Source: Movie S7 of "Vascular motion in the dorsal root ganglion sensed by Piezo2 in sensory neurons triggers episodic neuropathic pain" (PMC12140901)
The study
The authors image the lumbar dorsal root ganglion (DRG) of living, anaesthetised mice with spared nerve injury (SNI, two of three sciatic nerve branches tied and cut), a model of neuropathic pain. They study the spontaneous activity of sensory neurons and the small blood vessels in the ganglion.

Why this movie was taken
It is one of several example recordings in which neurons and vessels are viewed together. Sensory neurons express the calcium indicator GCaMP6s (green, brighter when calcium rises). Blood vessels appear dark; in some experiments injected dextran made them easier to see. Single panel, widefield fluorescence, 4x objective, typically 1.25 to 1.67 images per second. No clock or scale bar is visible in the two frames supplied. A white arrow is drawn on the frames; the caption does not explain it. It is unclear whether the vasoconstrictor phenylephrine was given: the text cites this movie with phenylephrine recordings, but the caption does not mention the drug.

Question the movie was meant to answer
What do the neurons and the blood vessels of the injured DRG do during the recording, and is there any relation between them in place or time?

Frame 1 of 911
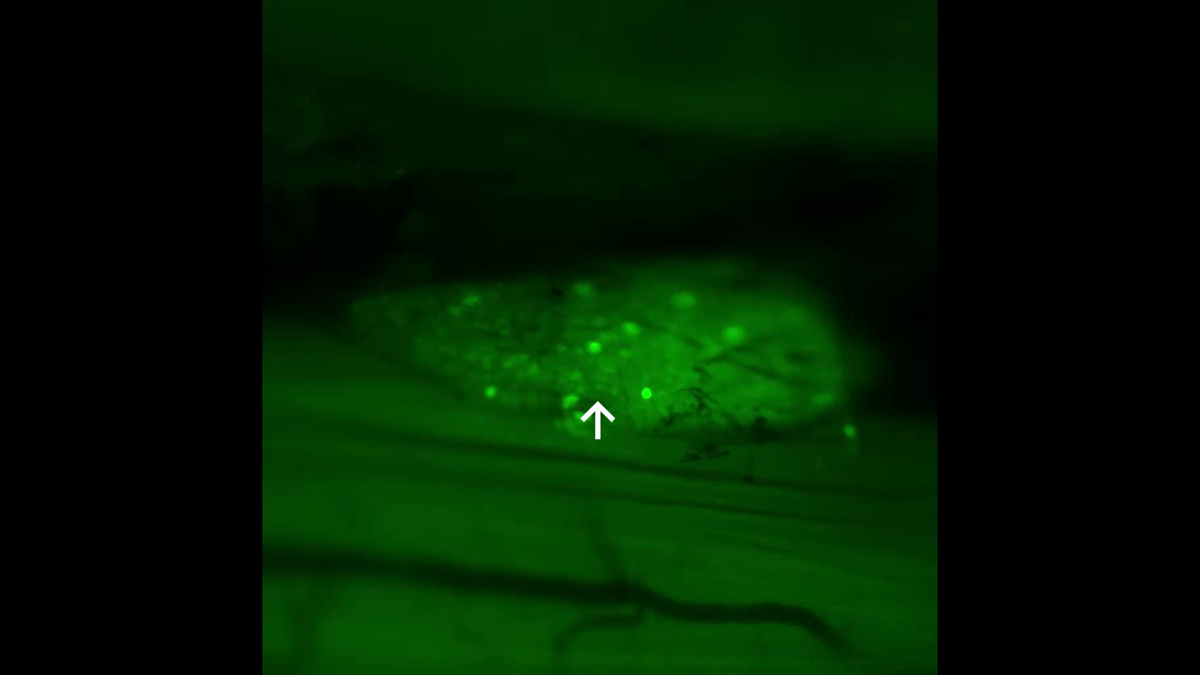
The lumbar dorsal root ganglion holds the cell bodies of sensory neurons whose axons run from the hindlimb to the spinal cord. Normally these somata fire little on their own: impulses start at the peripheral endings and pass by, each soma wrapped in satellite glia and fed by a dense capillary bed. Ganglion capillaries are known to be leaky, and pericytes or smooth muscle can narrow the vessels, so local flow could influence neuronal excitability, or the reverse. After nerve injury, some somata become ectopic sources of spikes. Each burst opens voltage-gated calcium channels, and GCaMP6s reports the calcium rise with a decay of a second or more, so it shows bursts, not single spikes.

Here the wedge-shaped ganglion holds many dim somata and roughly ten distinctly bright ones, scattered rather than clustered. These may be firing, but high indicator expression or damaged, calcium-loaded cells would look the same in one frame; the small, intense, round one especially could be such a cell. Dark vessels cross the ganglion, and a large branching one runs over the adjacent fibre-rich tissue, probably roots or spinal cord; blood lacks GCaMP and haemoglobin absorbs light. The arrow marks ganglion tissue just beside bright somata. Vessel tone and any coupling cannot yet be judged.

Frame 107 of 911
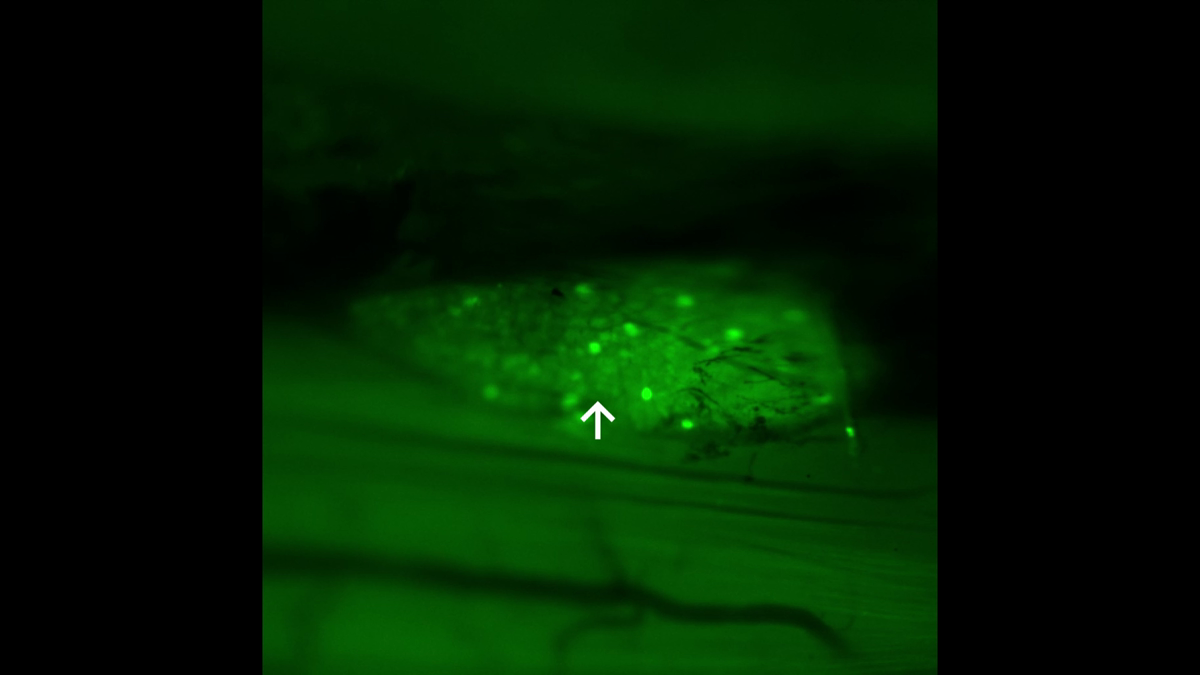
One sensory neuron at the ganglion's border, facing the fibre tract, has raised its calcium. Its soma was indistinguishable from the tissue about 18 frames earlier in much the same focal plane, and is now among the brightest. That is probably an ectopic burst opening calcium channels, although one sample cannot separate a brief burst from lasting calcium loading. No other soma clearly joins it, so it appears to act alone rather than in a synchronised cluster.

The intense round soma stays bright throughout, which favours high indicator expression or chronic calcium load over intermittent bursts. The general sharpening of somata and dark branches at the ganglion's broad end follows a focal shift, so it shows neither recruitment nor vessel dilation.

The new cell lies near those dark branches, but some are ragged enough to be pigment or surface blood rather than perfused vessels. The large vessel over the tract keeps its course and approximate calibre. Nothing yet links the neuron's activation to a vascular change.

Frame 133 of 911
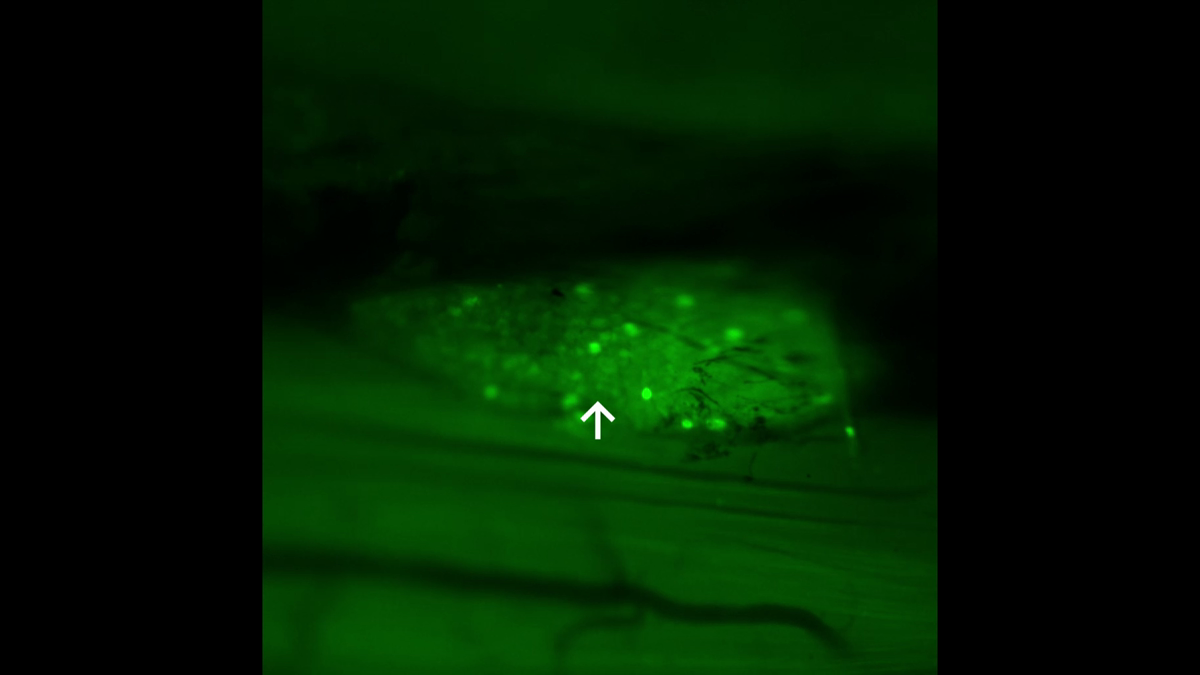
A second site beside the first active neuron has now raised its calcium, so activity at this border of the ganglion is no longer confined to one cell. Its GCaMP6s signal comes on between frames 120 and 124 and persists to frame 133. It looks mottled, either one soma crossed by dark strands or two adjoining cells.

The first neuron stays bright throughout, roughly 16 to 21 s at the typical imaging rate. That outlasts the decay of a single short burst and suggests repeated firing or sustained calcium loading. The neighbour follows at least 8 s later, too slowly for direct electrical spread alone. After nerve injury, satellite glia are known to increase their gap-junction coupling, and released ATP or potassium can excite neighbours; a shared local stress, or chance, would also fit.

The dark branches beside these cells and the large vessel over the tract show no clear calibre change. Proximity to possible vessels is therefore the only vascular link, and blood flow is not measured here.

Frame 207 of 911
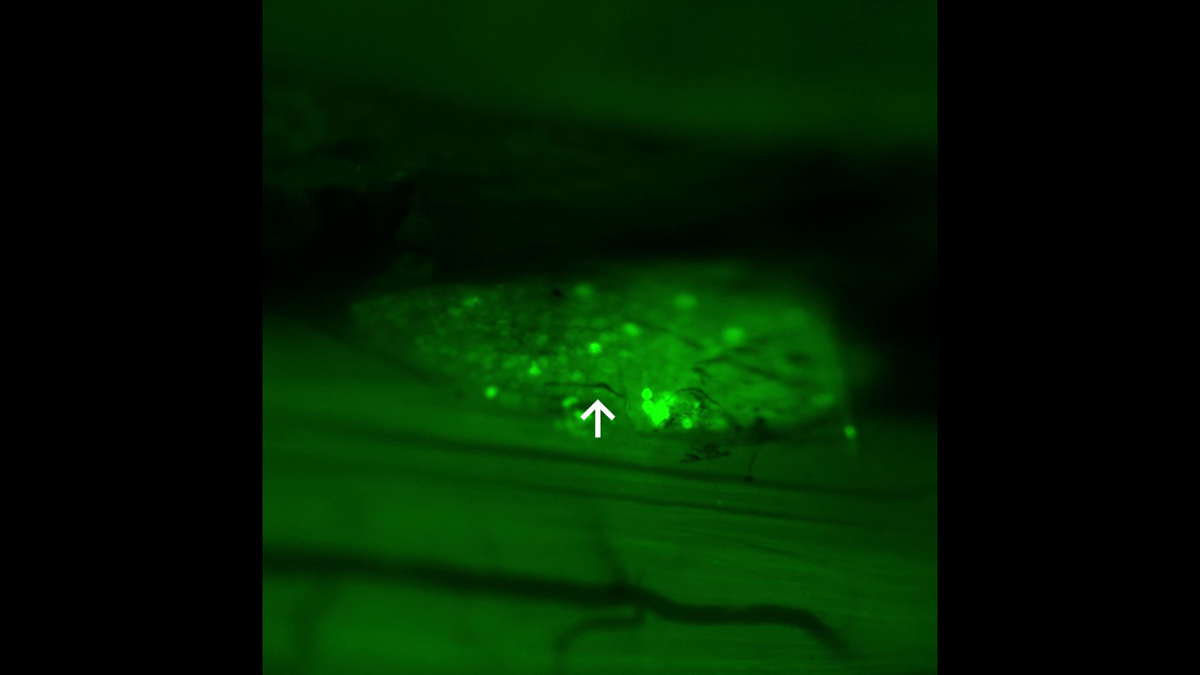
Sensory neurons at the ganglion border raise calcium one after another, shortly after a vessel-like line appears beside them, at the arrow. The line is absent at frame 145 and dark by frame 147, while the narrow end comes no further into focus; it starts near the bright round cell and reaches toward the narrow end by about frame 165. Blood filling a collapsed vessel could start this abruptly, although nothing labels plasma. A border soma beside it dims by about a fifth at that moment and stays dim, so the vessel probably shades or displaces tissue.

The two earlier border sites decline smoothly to a minimum near frame 187, which favours transient activation over lasting calcium loading; both then fire again, from about frames 191 and 205. A soma within two cell diameters of the line's narrow-end tip rises from about frame 183 and its neighbour from 187. Cells beside the round cell follow from 195 and fuse by 207, 29 to 40 s after the line appeared. Vessel filling might excite neurons by stretch or altered supply, while glial gap junctions or ATP recruit neighbours. However, the first border neurons fired before the line emerged, so order alone does not show cause.

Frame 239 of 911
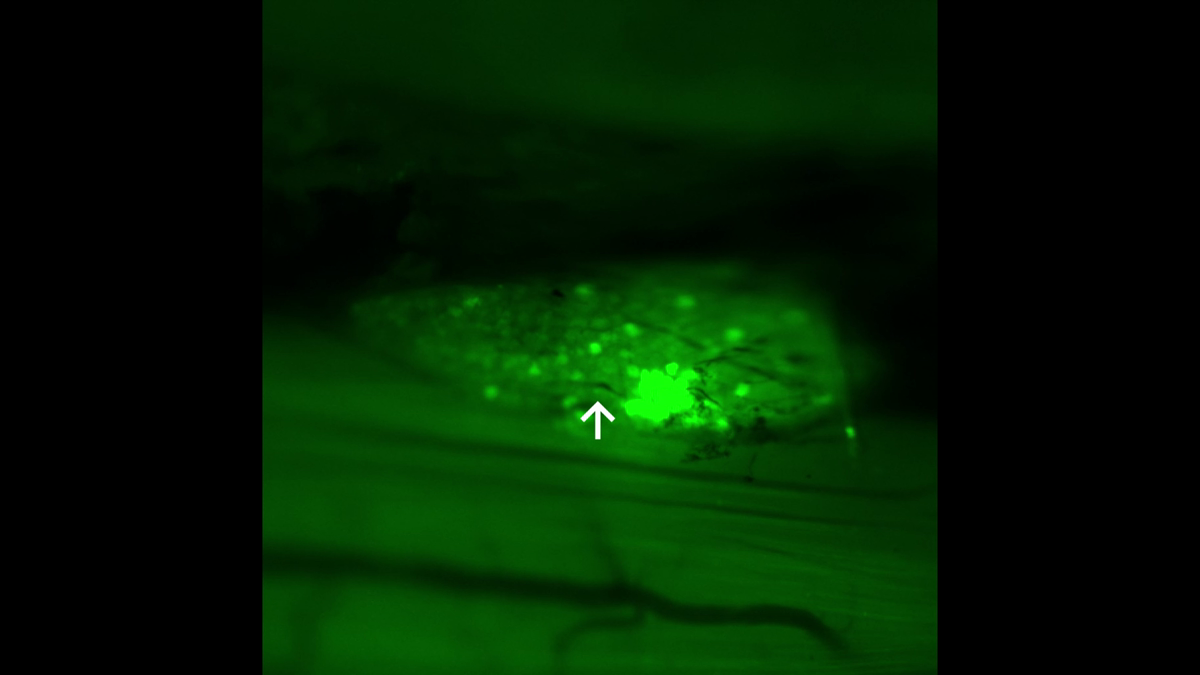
Calcium activation is now spreading from neuron to neuron outward from the border cluster. New round cells switch on at its edge, both toward the narrow end and deeper into the ganglion, then across the gaps, until they form one continuous patch; the two early border sites, active again, extend it toward the broad end. Core cells do not visibly fade, suggesting sustained firing or depolarisation, although saturation hides fluctuations and cell number. The first border site and the somata near the line's narrow-end tip pass their peaks and begin to decline, so the earliest cells are already recovering.

This spread, a few cell widths over roughly 19 to 26 s, suits diffusing potassium or ATP, or relay through satellite glia, better than fast electrical conduction; spreading local injury or ischaemia could look similar. Surrounding somata change little until late, so refocusing cannot explain it. A separate soma toward the broad end lights by frame 239, so contact with the patch is not required.

The arrowed vessel-like line keeps its contrast and width near the patch. Its narrow-end part fades as that end blurs, probably through focus. The tract vessel keeps its calibre. The patch grows beside the line and over other dark strands, but no constriction is clear.

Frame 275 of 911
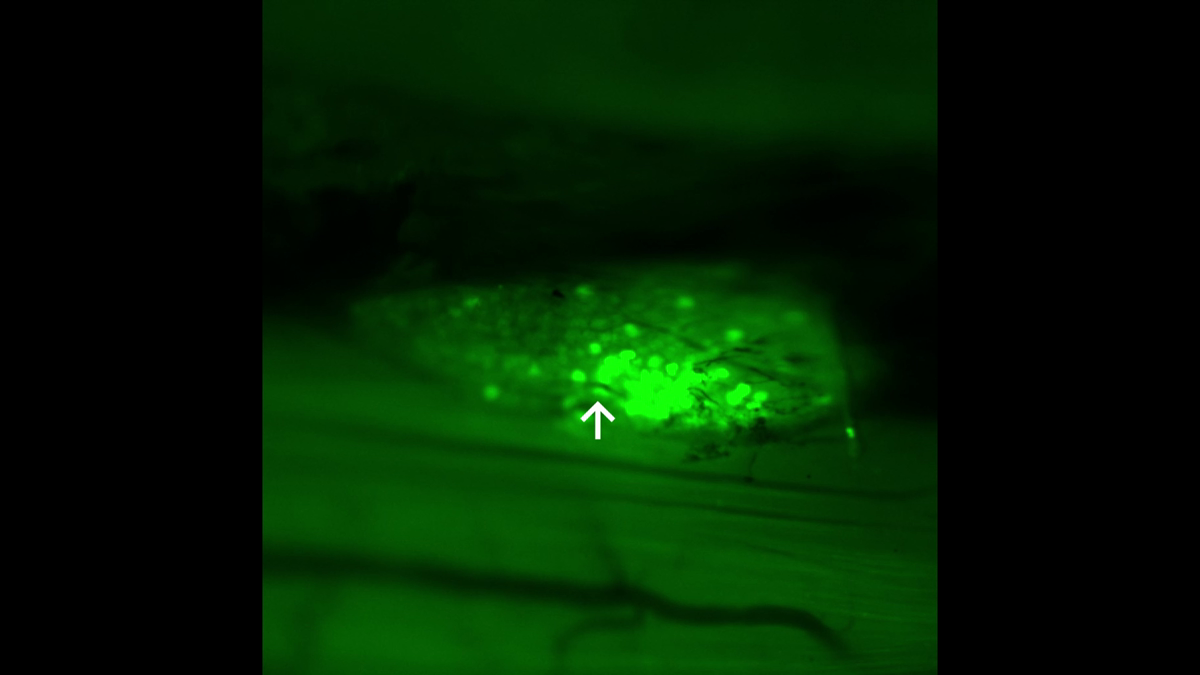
The wave of neuronal activation keeps advancing, but now in outlying groups rather than as one continuous edge. An isolated oval soma deeper in the ganglion switches on by frame 245, before the cells between it and the patch. Toward the broad end, the separate soma brightens and neighbours join from about frame 247. From about frame 251, neurons along the narrow-end side of the patch light and merge, and more outliers follow. This patchiness over roughly 22 to 29 s suits a diffusing signal reaching cells of unequal excitability, or a stress shared across a local vascular territory; most distant somata stay unchanged.

Recovery is so far confined to the earliest cells. The narrow-end somata near the tip of the arrowed line, which led the wave, have lost half or more of their rise, and the first border site is fading. Only small gaps open inside the older patch, whose core stays near saturation.

The new narrow-end group borders the arrowed vessel-like line, which is clearest around frame 259, when the narrow end is briefly sharper. Neither it nor the tract vessel shows convincing narrowing, so within this interval the relation is one of place, not demonstrated cause.

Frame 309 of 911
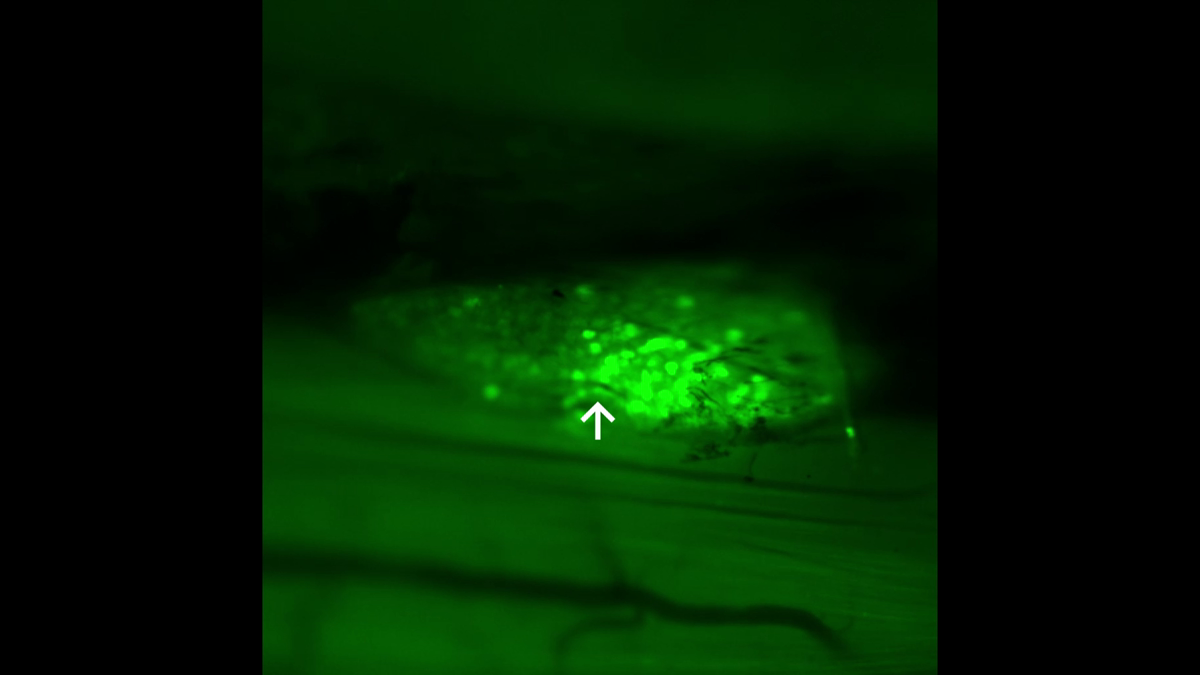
The recruitment wave is moving deeper into the ganglion while the neurons it reached first begin to recover. From about frame 285, somata along the deep edge of the patch raise calcium and merge into an elongated group. A separate soma toward the narrow end appears by frame 292 and brightens further. Behind them, core calcium starts to fall slowly from about frame 293, and the broad-end pair dims. The core separates visibly into individual cells between frames 303 and 309, but a general dimming of the field by about 5% makes that separation look more abrupt than the neurons' own decline.

An advancing front with a slowly fading rear over 20 to 27 s suits a travelling depolarisation, perhaps carried by potassium or ATP, after which cells pump calcium out, spikes fail or glia clear the signal. Permanent calcium overload fits less well, at least for the dimming cells.

The arrowed vessel-like line stands out more because adjoining neurons are brighter; its width and course hold. The tract vessel keeps its calibre, so no vascular response is established.

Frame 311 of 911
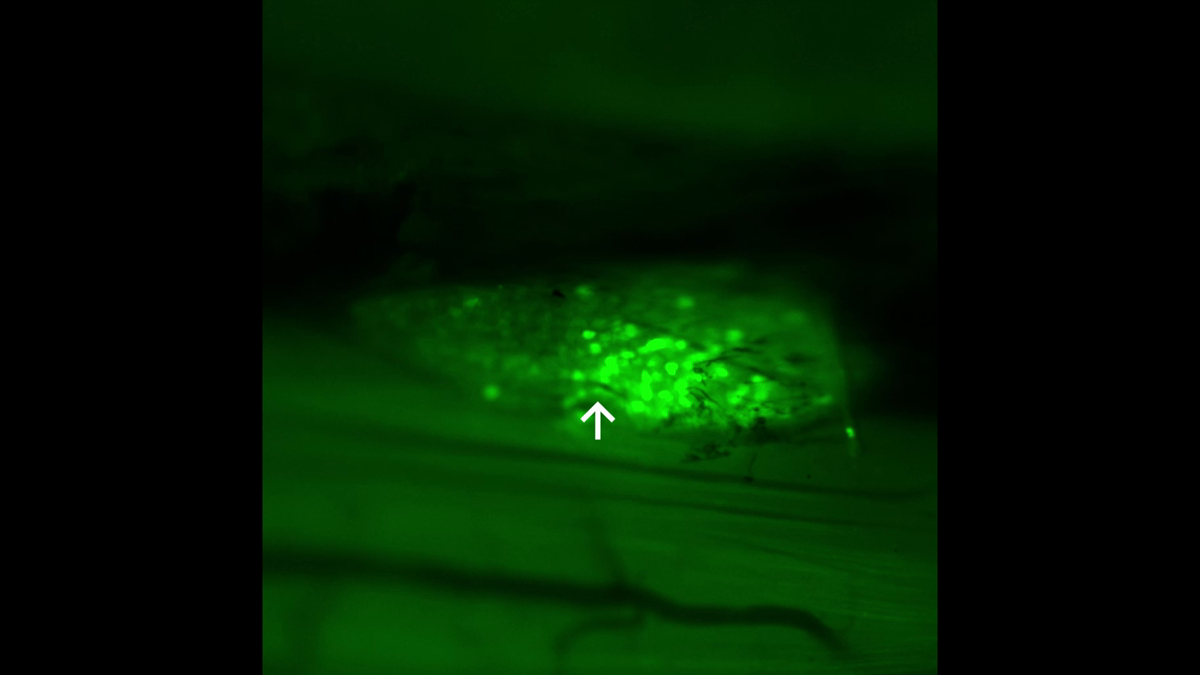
The neurons show no measurable change over this step of about 1.2 to 1.6 s, and no new cell joins. In the core near the border the somata and the narrow-end group stand out more clearly, but the whole field dims together: the fibre tract and tissue outside the ganglion lose about 6%, the active core about 5%. A shared loss of illumination, acting on a core near saturation, therefore accounts for the clearer cells. Any continuing fall in calcium is too small to separate from it, as expected for a step about as short as the indicator's own decay.

The arrowed vessel-like line and the tract vessel keep their course and apparent width, so nothing vascular accompanies this step.

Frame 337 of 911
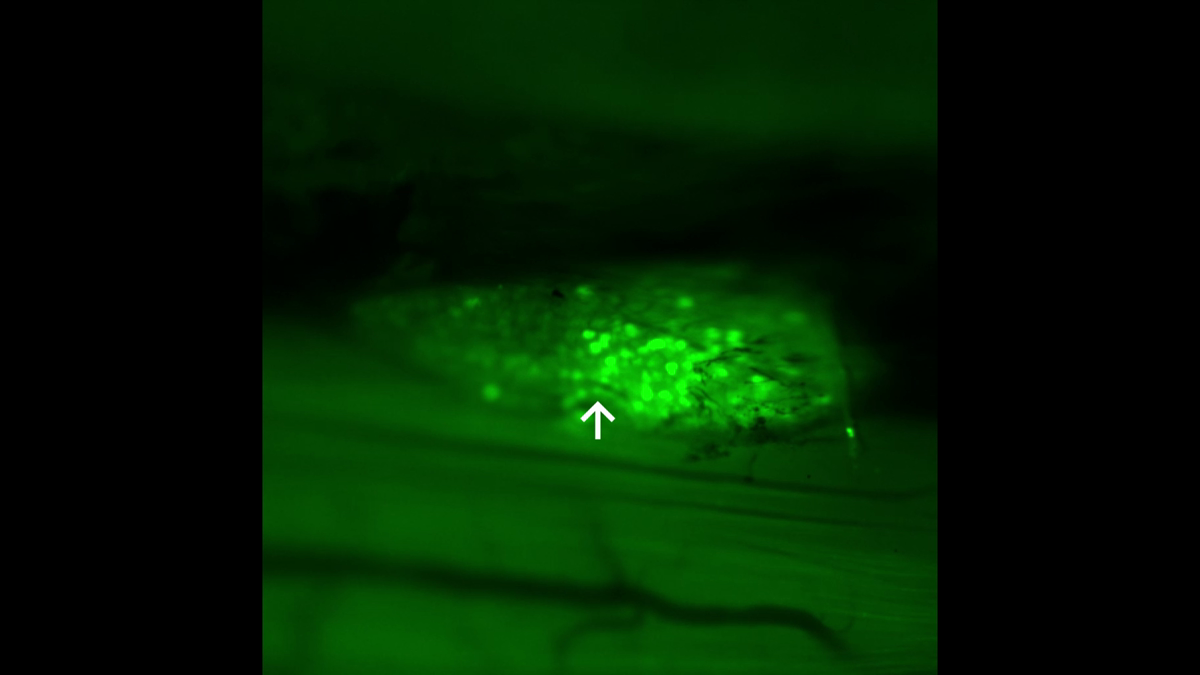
The wave is now mostly in recovery, with only single neurons still being recruited at its deep and broad-end margins. In the core near the border and along the narrow-end side, GCaMP6s signal falls gradually over roughly 16 to 21 s, and fused profiles resolve into round somata. The rest of the field brightens slightly while the core loses about an eighth of its signal relative to it, so falling calcium explains this better than an illumination or focus shift. The decline is slower than the indicator's own decay, suggesting that firing or depolarisation wanes gradually.

Meanwhile, a soma beside an already bright cell toward the broad end switches on by about frame 315, and another joins the small deep group at the narrow-end side, rising from about frame 313 to 337. Both stay bright, as does much of the elongated deep group. Scattered late recruits suit a weakening extracellular signal that still reaches the more excitable cells, although independent ectopic firing is possible.

The arrowed vessel-like line shows no clear width change, so neuronal recovery has no visible vascular counterpart.

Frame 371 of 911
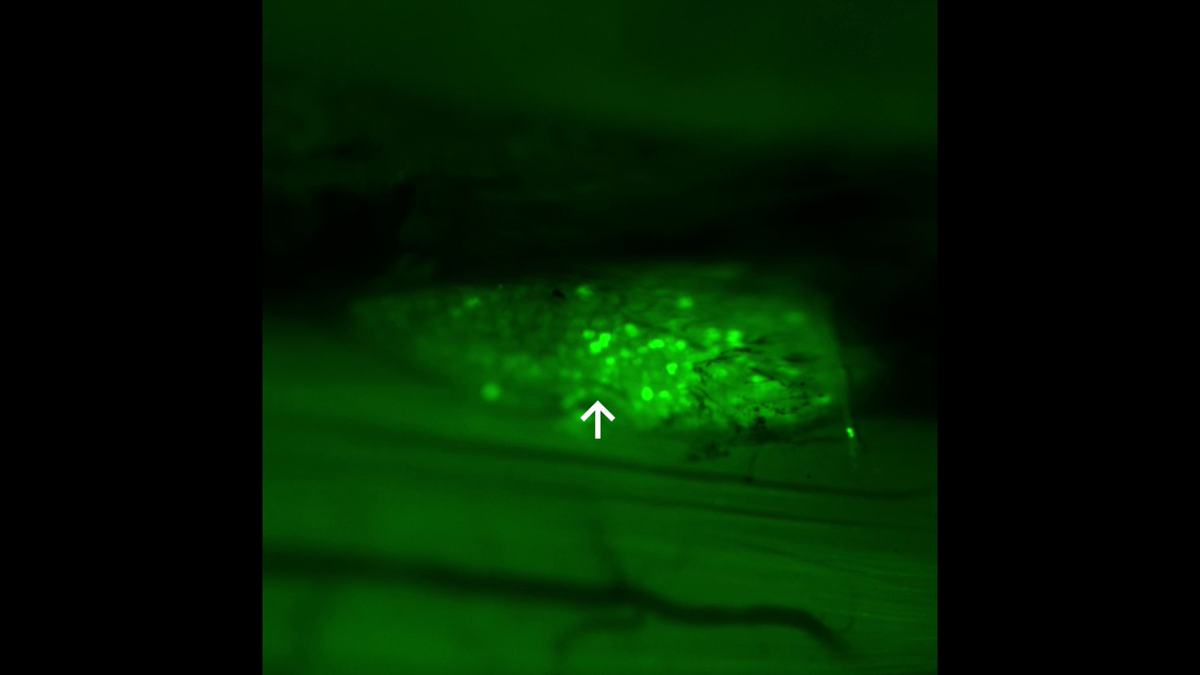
The recruited neurons are now mostly in recovery, and no new cell clearly joins, so the wave seems to have stopped advancing. Over roughly 20 to 27 s, GCaMP6s signal falls steadily in the core and along the narrow-end side. The elongated deep group, among the later recruits, now dims into separate somata too. The small deep group at the narrow-end side, which gained a cell last, stays brightest, so recovery roughly follows the order of recruitment. That suits cells each going through a limited period of firing or depolarisation, then clearing calcium, better than a shared stress lifting everywhere at once.

A few core somata stay intense, including the round cell that was bright from the start. A diffuse glow also remains between cells, probably from deeper, out-of-focus neurons still holding calcium. Outlying somata barely change, which argues against bleaching or defocus.

The arrowed vessel-like line and the tract vessel keep their apparent width, so recovery proceeds without visible vessel dilation, though flow is unmeasured.

